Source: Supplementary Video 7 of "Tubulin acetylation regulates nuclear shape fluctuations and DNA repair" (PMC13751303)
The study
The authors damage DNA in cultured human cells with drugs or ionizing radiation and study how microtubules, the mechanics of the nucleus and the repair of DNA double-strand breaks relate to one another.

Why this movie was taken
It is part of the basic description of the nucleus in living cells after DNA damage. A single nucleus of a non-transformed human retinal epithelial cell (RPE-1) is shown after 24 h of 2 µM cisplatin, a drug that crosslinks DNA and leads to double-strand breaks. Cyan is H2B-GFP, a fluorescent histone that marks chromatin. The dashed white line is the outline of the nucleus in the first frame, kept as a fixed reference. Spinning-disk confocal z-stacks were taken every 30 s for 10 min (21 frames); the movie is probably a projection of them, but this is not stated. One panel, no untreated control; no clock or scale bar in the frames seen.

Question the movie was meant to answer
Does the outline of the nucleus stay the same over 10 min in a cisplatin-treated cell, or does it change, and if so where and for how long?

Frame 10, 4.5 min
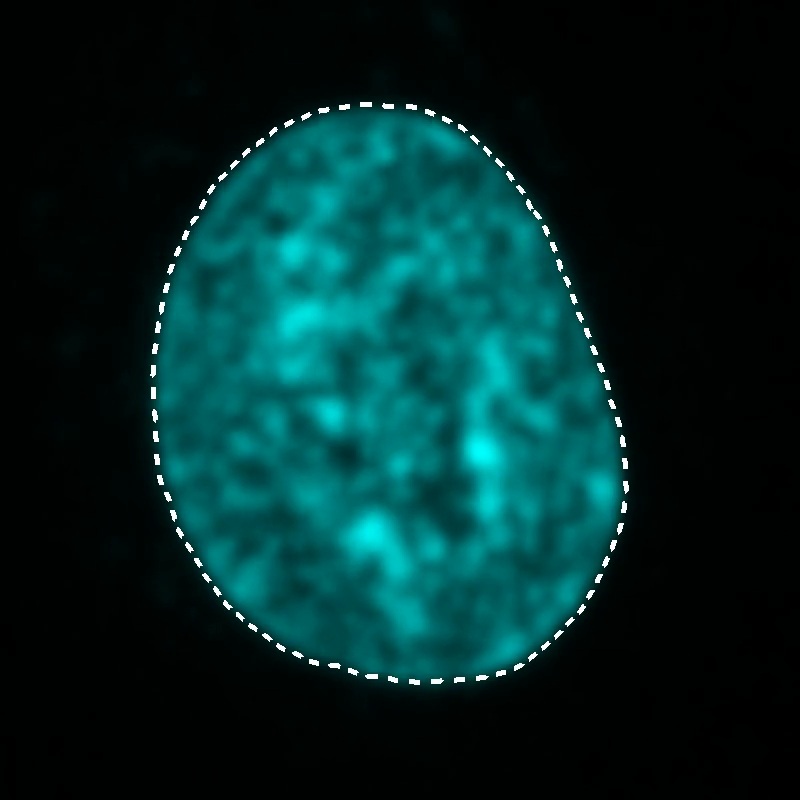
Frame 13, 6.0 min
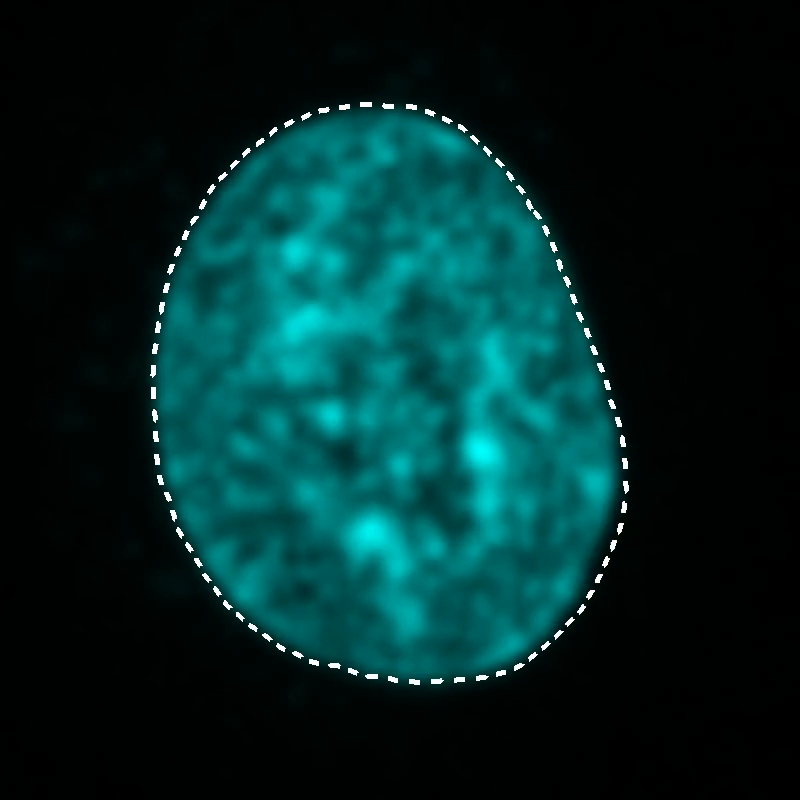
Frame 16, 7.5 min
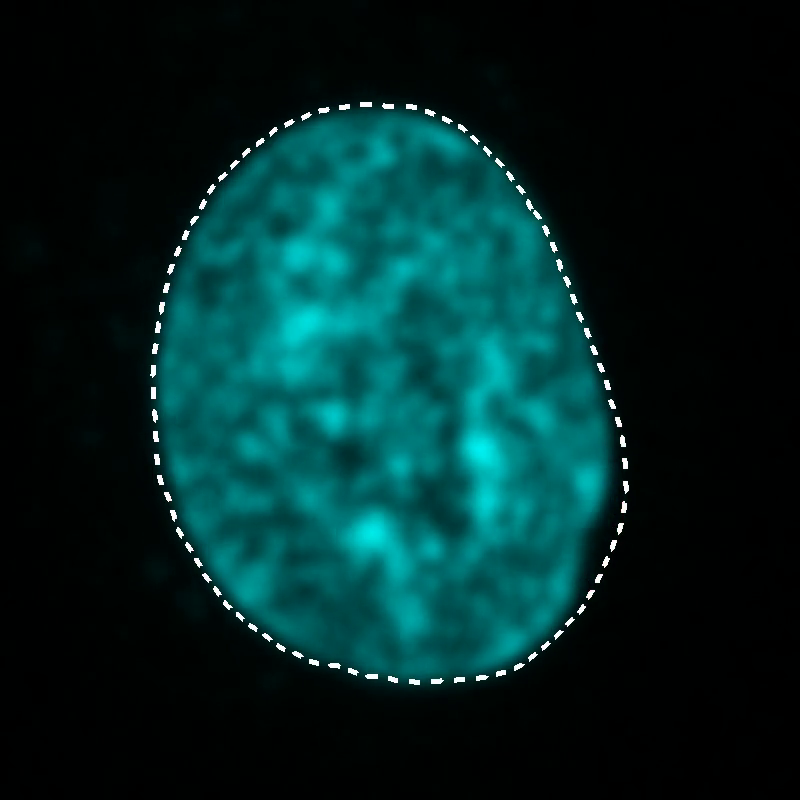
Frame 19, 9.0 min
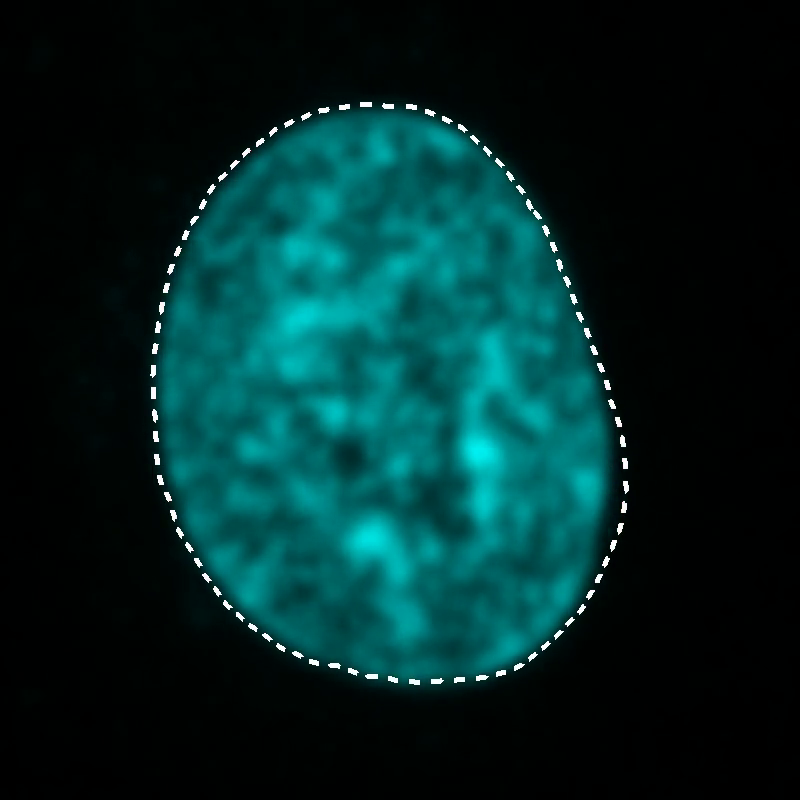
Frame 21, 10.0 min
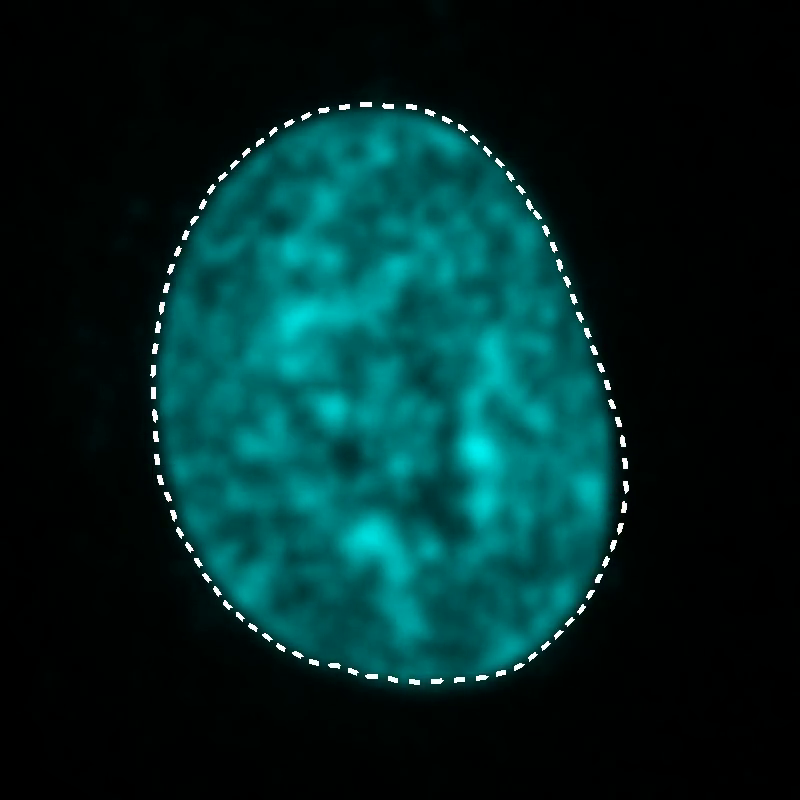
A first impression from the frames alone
The inward deformation shifts along the nuclear edge, recovering behind while deepening ahead. Seen: the edge flattens from about 5-5.5 min and is notched by 6.5 min. The stretch away from the flatter flank then returns to the reference while the stretch beside the peripheral domain keeps moving in, deepest near 8.5 min. Established: microtubules and actin can press on the envelope directly or load it through LINC complexes. Inference: a load sliding over the surface, such as a microtubule bundle, a moving centrosome or an actin cable, would give this order more naturally than one push followed by uniform elastic return. If so, one moving load would successively strain different lamina-attached chromatin regions. A spreading lamina buckle or unequal local relaxation could look similar.

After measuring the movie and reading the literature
A nuclear dent shifts sideways in one cell
In one drug-damaged human cell, an inward dent in the nucleus shifted along the nuclear edge over about four minutes, smoothing out first at one end while the other end was still deepening; what pushed it, and whether one moving force or two neighbouring pushes did so, cannot be told from the movie.

Not tested first: Video 7 has no label for microtubules, centrosome, actin or lamina, raw z-stacks are not available, and the centrosome movie did not show a dent following a centrosome. The claim below concerns one dent in one nucleus.

The nucleus keeps its outline for about five minutes, then is pushed in at the lower right. The first reader said the dent then shifts along the edge. It does. I traced the edge against the dashed reference. A 22 px notch is present at 6.5 min, depth peaks at 24 px at 7.0-7.5 min, and by 10 min the deepest point has gone from arc +12 to -55 px, towards the flatter flank. The stretch behind peaks at 6.5 min and ends at the reference; the stretch ahead peaks at 8.5 min and is still 8-11 px inward at the end. So 8.5 min is the peak of the leading stretch only.

This is not drift: the interior stays in register to about 0.4 px, and a compact chromatin domain under the dent is pushed inward but hardly along the edge. A stationary shape fits worse (R2 0.93) than one moving at 20 px/min (0.986), and noise alone does not give that speed. But a single sliding load is not established. Two overlapping fixed pushes fit slightly better with more parameters (0.990), and most of the shift comes after 8 min, while the dent gets shallower, as uneven recovery or a spreading buckle could give.

The paper reports that such dents need microtubules and gather near the centrosome, which wanders about 40 degrees; this dent moves about 15. In the centrosome movie, another cell, the centrosome moves along the edge at a similar relative rate and ends beside a deepening dent. That makes it a candidate. Yet that dent's centre stays put, and a shallow inward stretch preceded the centrosome's arrival. Travel was seen in 1 of 2 traceable dents and 0 of 5 other movies; the break-focus movies are a poor test, without a positive control, and lack a clear dent even where fluctuations are expected.

The paper's legend marks this dent as a transient, localized fluctuation. Text, legends, Methods and the returned reviewer passages do not describe travel, but no figure image could be opened. Nearest opened work is the source paper itself; reversible dents away from centrosomes are known in prophase, and microtubule-dependent invaginations in PARP-inhibited cells. What remains new is the sideways shift, in one nucleus. Plotting dent and centrosome position per frame in the existing centrosome movies would settle it.

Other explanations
1. Two neighbouring pushes, the second outlasting the first: about 23%. For: slightly better fit (R2 0.990 vs 0.986), and the paper counts one or two fluctuations per nucleus. Against: 12 more parameters and fitted sites only 45 px apart with broad overlapping shapes. Not excluded.
2. One push with uneven elastic return or a spreading lamina buckle: about 20%. For: most of the shift of the deepest point comes during recovery, and a fixed centre with free widths reaches 0.985 (31 parameters). Against: leading sites are still moving in until 8.5 min while trailing sites (+23 to +97) have been coming out since 6.5 min, so passive return alone is not enough; a spreading buckle is.
3. Oblique or vertical motion of a fixed dent, or slight tilt, seen in projection: about 6%. For: Methods say maximum projections were analysed after rigid-body registration, and z was not available to test it. Against: interior stays registered and the rest of the edge varies by about 1 px.
4. Actin cable: about 2%; untested here.
5. Display, bleaching or threshold artefact: below 1%; same direction at three thresholds and visible by eye.

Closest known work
Nearest: PMC13751303 (source, opened): same movie and dent; microtubule-dependent, centrosome-near transient fluctuations. Left as new: only that the dent shifts along the edge, in 1 nucleus.
PMC10338514 (opened): reversible localized inward dents of HeLa nuclei in late G2/early prophase, away from centrosomes and microtubule bundles and tied to chromatin condensation, with later irreversible dents from centrosome pushing. Same: transient inward dents. Differs: stage and cause; no sideways travel in the passages read.
PMC12174318 (opened): microtubule-dependent envelope invaginations and break mobility in PARP-inhibited BRCA1-deficient mouse cells. Differs: invaginations scored in fixed cells; nocodazole there increased them.
PMC11586520 (opened): fly emerin mutants with centrosomes at lamina distortions not caused by microtubule nucleation. Differs: system, no travel in passages read.
PMC12611788 (abstract only): LMNA cardiomyopathy, nuclear damage by microtubule force. PMC13556228 (abstract only): microtubule-driven extreme nuclear deformation in a fungus.
Lead from memory, not found by search: microtubule-induced nuclear envelope fluctuations in early Drosophila embryos.

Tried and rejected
Drift, rotation, bleaching and threshold choice as causes of the shift: rejected. Rank analysis (first component 93%, second 6%) cannot tell movement from two sites. Polar kymographs of 16 panels in Videos 2, 9, 10, 11: the strong narrow bands look like isolated foci, debris or failed outlines rather than dents; first version crashed and was rerun, and no positive control was run with it. Video 8 as proof that the dent follows the centrosome: rejected. One near-dent registration value (last frame, -4.3 px) and shifts of 2-3 px in y at frames 14-16 in that same window are likely poor registration of a deforming region and were not used.

